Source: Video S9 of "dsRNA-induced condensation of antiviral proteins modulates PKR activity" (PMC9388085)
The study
The authors put double-stranded RNA into cultured human cells, mainly the A549 lung line, and use fixed and live imaging to ask where the dsRNA-activated kinase PKR is located in the cell and how this relates to its activation and to cytoplasmic RNA granules.

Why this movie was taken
It is one of a pair of live recordings used to examine the physical behaviour of PKR in the cell over time. It most likely shows A549 cells lacking their own PKR (possibly also lacking RNase L), stably expressing mApple-tagged PKR and transfected with poly(I:C), a synthetic dsRNA; the exact line is not stated for this file. Single small cropped panel; the only colour seen is magenta, presumably mApple-PKR. The printed clock runs from 152 to 198 min, probably time after transfection, over 24 frames (about 2 min apart if evenly spaced). The white bar is a scale bar of unstated length.

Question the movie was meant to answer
How does the PKR signal in this region change in distribution, number, shape and position over time?

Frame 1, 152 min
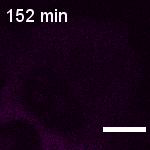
PKR is a cytoplasmic sentinel for viral RNA. Its two N-terminal dsRNA-binding domains grip the duplex without needing a particular sequence, and when two or more molecules sit on the same RNA their kinase domains dimerise and phosphorylate each other. Active PKR then phosphorylates eIF2α, which starves ribosomes of initiator tRNA and shuts down most translation; the stalled mRNAs can condense into stress granules. Here poly(I:C) probably stands in for viral dsRNA, and mApple-PKR presumably reports where the kinase is, though not whether it is phosphorylated. The experiment asks whether PKR stays dispersed as it meets dsRNA or gathers into assemblies, and whether those behave like fluid droplets or fixed structures.

At 152 min PKR is still dispersed in two adjacent cells. The brighter cell carries a smooth cytoplasmic signal that curves around its dark nucleus. Its neighbour, which fills most of the view, holds roughly a third as much displayed signal above the empty background, again in the cytoplasm and around a darker nucleus of its own, as expected for a mainly cytoplasmic protein. It probably expresses less PKR or is thinner. No distinct cluster stands above the noise in either cell. Either dsRNA has not yet reached the cytosol here in quantity, or PKR is already bound to it in complexes too small to resolve; diffuse signal alone does not prove that the kinase is inactive.

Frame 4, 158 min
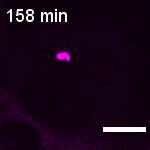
PKR has gathered into one concentrated assembly in the faint cell, going from no visible cluster at 154 min to a bright two-part body at 156 min, just outside that cell's nucleus. The cell's dispersed cytoplasmic PKR is unchanged until 154 min, then falls by roughly a fifth at 156 and nearly a third by 158, so the body is probably filling from the cell's own free pool. The bright neighbour does not dim, so bleaching cannot explain the fall, and a preformed cluster merely drifting into focus would not cause it.

Recruiting a dispersed protein this fast to a single site suggests that dsRNA suddenly became accessible there, perhaps as one endosome or lipid complex ruptured and released poly(I:C). Long duplexes offer many binding sites, and PKR's paired RNA-binding domains and dimerising kinase domains could crosslink them into a network. Such crowding would favour trans-phosphorylation, though this signal cannot show it.

By 158 min the PKR body is larger and its two lobes are joined, through fusion or simply through added PKR filling the gap. It stays lobed and has not rounded up like a fluid drop. The brighter neighbour keeps its PKR dispersed, so expression level alone does not trigger assembly.

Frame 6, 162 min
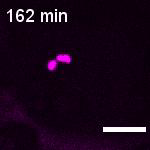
PKR is now assembling at a second site beside the first, and the cell's free PKR keeps draining. A faint, small PKR body appears at 160 min, separated from the first by a narrow gap, and by 162 min it is bright, larger and nearly touching it. It brightens in place while the first body gains a little and then holds, so the second is recruiting PKR rather than splitting off. The dispersed cytoplasmic signal supports this: it is down to about half its starting level at 160 min and little more than a third at 162, while the bright neighbour does not lose signal.

A second start so close by probably means that poly(I:C) became accessible here in steps, perhaps from neighbouring endosomes or one clumped lipid complex, so the single rupture I suggested earlier may be too simple. Each site seems to fill within a few minutes, as expected if diffusing PKR is captured by many binding sites on dsRNA.

The first body's notch has mostly filled, yet it remains elongated, and the two bodies have not merged into a rounded drop. That fits a crosslinked network, but contact is too recent to rule out slow fusion.

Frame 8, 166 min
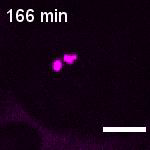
The two PKR assemblies are travelling together without coalescing. From 162 to 166 min both shift the same way by about a third of a body length, and their near-contact has opened into a slightly clearer gap. Shared movement suggests both are embedded in the same moving patch of cytoplasm or held by cytoskeleton or membranes, although the neighbouring cell's nuclear border also shifts somewhat, so part of it may be drift of the whole field.

The first body lies lengthwise at 162 min, tilts by 164 min and looks wedge-shaped at 166 min. Its outline keeps changing without relaxing to a sphere, so an irregular, stiff PKR–dsRNA network is probably turning in three dimensions; active remodelling or a change of focus could look similar. The second body stays a compact oval and still gains roughly a fifth more signal, far slower than its first rise. Its filling is slowing as the dispersed PKR around it drops to about a quarter of the starting level, so supply may now limit growth, though saturation could hide further recruitment. Failure to merge at such close range weakens the idea of readily fusing droplets, but real contact is unproven.

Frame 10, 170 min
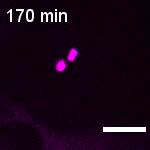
PKR recruitment has levelled off because the cell has little dispersed PKR left to give. By 170 min the cytoplasmic signal is down to about a seventh of its starting level above empty background, the two assemblies have stopped gaining signal, and no third site appears. The bright neighbour's dispersed PKR is undiminished, so neither bleaching nor a general focus loss explains this. Exhaustion of the free pool is the simplest reading, although filled dsRNA sites or saturation hiding slow growth could contribute.

The assemblies themselves behave more like solid particles jostled in the cytoplasm than like relaxing droplets. The first body is at its shortest at 168 min, as oval as its partner, but by 170 min it is a rod again, about as long as the wedge seen at 166 min and pointing toward its partner. Surface tension would keep a shortened drop compact, so a stiff PKR–dsRNA network probably turned partly end-on to the view and back. Stretching by cytoskeleton or a brief change of focus could look similar.

The gap widens, then narrows as the rod turns, and the first body swings slightly around the second, so the two are probably not rigidly joined. Both move on by several times more than the neighbour's nuclear border does, so this travel is mostly their own or their cytoplasm's rather than drift of the field.

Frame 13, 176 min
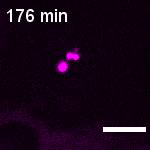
The first PKR assembly turns as a unit without losing its elongated form, as expected for a crosslinked PKR–dsRNA network. From 170 to 176 min the rod swings through nearly a right angle, ending crosswise with its inner end still beside its partner. This looks like pivoting on a loose tether or steric contact, perhaps driven by cytoskeletal or membrane movement. The neighbour's nuclear border does not rotate with it, so field drift cannot explain the turn.

By 176 min two lobes with a notch are evident again in the rod, so the earlier filling probably hid incomplete merging rather than recording full fusion; bending is also possible. The second body becomes rounder and perhaps slightly larger, which could reflect slow relaxation, added PKR or a changed view. The two still do not coalesce.

A faint spot appears beside the rod's outer lobe at 176 min. It could be a third recruitment site or a fragment coming off, but compression makes one faint appearance uncertain.

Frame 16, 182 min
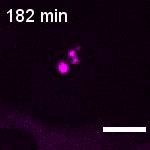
The first PKR assembly is coming apart and losing signal, while the second holds together. From 176 to 180 min the notch between the rod's lobes deepens into a gap as the outer lobe swings toward the second body. By 182 min both lobes are smaller and the outer one is clearly dimmer, though a faint bridge may remain. The faint spot persists through the interval, so it is probably a real PKR fragment or third site.

My picture of a single stiff rod now looks too simple: these are probably weakly linked PKR–dsRNA clusters, perhaps pulled apart by cytoskeletal forces. PKR may also be leaving the RNA, since autophosphorylation lowers its dsRNA affinity in vitro, or the RNA network may be loosening. The second body stays bright and compact, arguing against general bleaching or whole-field focus loss, but the lobes could be tilting out of the focal plane.

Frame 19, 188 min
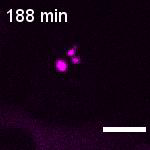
The first PKR assembly has finished splitting into two separate clusters, and the loss of signal seen earlier has largely stopped. The faint bridge at 182 min narrows to a bare contact by 184 min, and by 186 min a dark gap separates the lobes and stays open at 188 min. The dimmer lobe tightens into a compact spot, and its brightness then varies from frame to frame without a steady decline. This weakens my suggestion of ongoing PKR release or RNA loosening; tilting or focus probably explains part of the earlier dimming.

The fragments stay close to each other and to the second body, yet none fuses, as expected if the links within each PKR–dsRNA cluster are stronger than those between them. Shared cytoskeleton or membrane could hold the group together, though this movie shows neither. The second body stays bright and compact, with no clear gain to suggest that it takes up PKR from the fragments. The faint spot persists beside the brighter lobe without growing, so it looks more like a small remnant than an active recruitment site.

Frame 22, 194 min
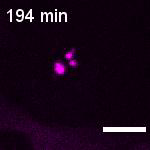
The PKR clusters have settled into a stable group, with no new splitting, fusion or clear recruitment. From 188 to 194 min the second body and the two fragments keep nearly the same triangle, and most of their small shared displacement comes in the last two minutes. The neighbour's nuclear border moves partly the same way, so some of this is probably field drift.

The earlier swinging has stopped, as if the forces that pulled the first assembly apart have eased or the pieces now share one anchor, though the movie shows neither. The fragments have stayed apart for about eight minutes at close range, which fits crosslinked PKR–dsRNA clusters better than freely fusing droplets. The second body varies between rounder and more oval without a lasting trend, so its earlier rounding was probably orientation rather than relaxation. The dimmer fragment keeps its PKR, which argues further against progressive release, and the faint remnant still lies beside the brighter one.

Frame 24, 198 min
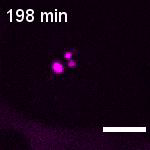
The PKR clusters remain three separate bodies to the end, and each holds its PKR. From 194 to 198 min the second body and both fragments keep nearly constant signal. The dimmer fragment looks flatter and duller in the last frame, but its total is unchanged and its peak has dipped this low before, so tilt or focus is the likelier cause than PKR leaving. Only the faint remnant beside the brighter fragment weakens, until it is hard to tell from its neighbour's edge. It was as faint once before, at 190 min, so a lasting loss is not established.

The triangle shifts slightly, partly with the neighbouring cell's nuclear border, and nothing fuses. Over the whole movie PKR gathered within minutes as the cell's dispersed pool drained, and that pool has not visibly refilled since. The assemblies then turned and split rather than coalesced, which fits crosslinked PKR–dsRNA networks, although in another human cell line about half the PKR in such clusters exchanged within seconds (PMC9086502), so the scaffold may hold while some molecules come and go. The bright neighbour still keeps its PKR dispersed, so assembly probably depends on local dsRNA delivery. Neither RNA binding nor kinase activation was shown directly.

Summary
PKR senses viral-type dsRNA: several kinases binding one duplex can activate each other, then phosphorylate eIF2α and slow translation. Here PKR, presumably reported by mApple, is dispersed in two adjacent cells at 152 min and still shows no cluster at 154. By 156 min it has gathered, in the fainter cell and just outside its nucleus, into a two-lobed body, which grows by 158. A second body appears beside it at 160 min and is bright by 162. Meanwhile that cell's dispersed cytoplasmic PKR drains, to about half by 160 min and about a seventh by 170, as displayed above empty background, and cluster growth levels off. The brighter cell forms no cluster in view and does not dim. Local release of poly(I:C), with PKR crosslinking the RNA, probably explains this fast capture, though the RNA is not visible.

From 162 to 176 min the first body shifts, tilts and turns while staying mostly elongated. Its lobes pull apart from 176 and are separated by a dark gap at 186 min. The second body stays compact. Through 198 min the three bodies remain close without fusing and hold their signal, while a faint remnant becomes hard to see. In other work similar PKR clusters contained phosphorylated PKR but not eIF2α, and disrupting them raised eIF2α phosphorylation, so clusters may buffer signalling rather than boost it (PMC9086502). This movie does not show activity.

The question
The movie answers most of this. Distribution and number are clear: PKR goes from dispersed (152–154 min) to one body (156), two (160–162), then three after the split (186–198), plus a faint spot seen from 176 onward, and most of the cell's dispersed cytoplasmic signal is lost as the bodies form. Shape is fairly clear: the first body is lobed, turns and divides, while the second stays round to oval. Position changes modestly; the movement up to 170 min is mostly the clusters' own, while later travel is partly shared with the neighbouring cell. The persistent separation favours crosslinked clusters over freely fusing droplets, but saturation, a single focal plane and unproven contact leave viscous or gel-like droplets possible; in another cell line such clusters both merged and segregated within minutes (PMC9086502). Exchange, RNA content and activation are not answered.

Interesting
First, assembly nearly empties the cytoplasm of dispersed PKR within about 15 minutes. I am confident of the fall, because it starts with the first body, occurs across the cell and spares the neighbour, so bleaching is excluded. A companion movie of the same study shows the same fall in a cell as its PKR bodies grow. One or two dsRNA sites may thus use up the sensor and leave little for later RNA. The nucleus dims much less, so nuclear PKR may be slow to join, but that faint signal is near the compression limit. Unsaturated whole-cell imaging with a nuclear marker, plus a second dsRNA dose, could test both.

Second, the second PKR body starts about four minutes after the first, almost beside it. dsRNA may escape in steps from one endosome group or lipid complex. I am fairly sure that these are separate starts, but unsure of the cause. Labelled poly(I:C) with an endosome-rupture marker such as galectin could test it.

Third, the first body splits while its partner stays intact, so links between PKR–dsRNA clusters may be weaker than links within them, or local forces may differ. The split is fairly certain, the cause is not. Fast z-stacks with labelled microtubules, nocodazole treatment and PKR dimerisation mutants would help.

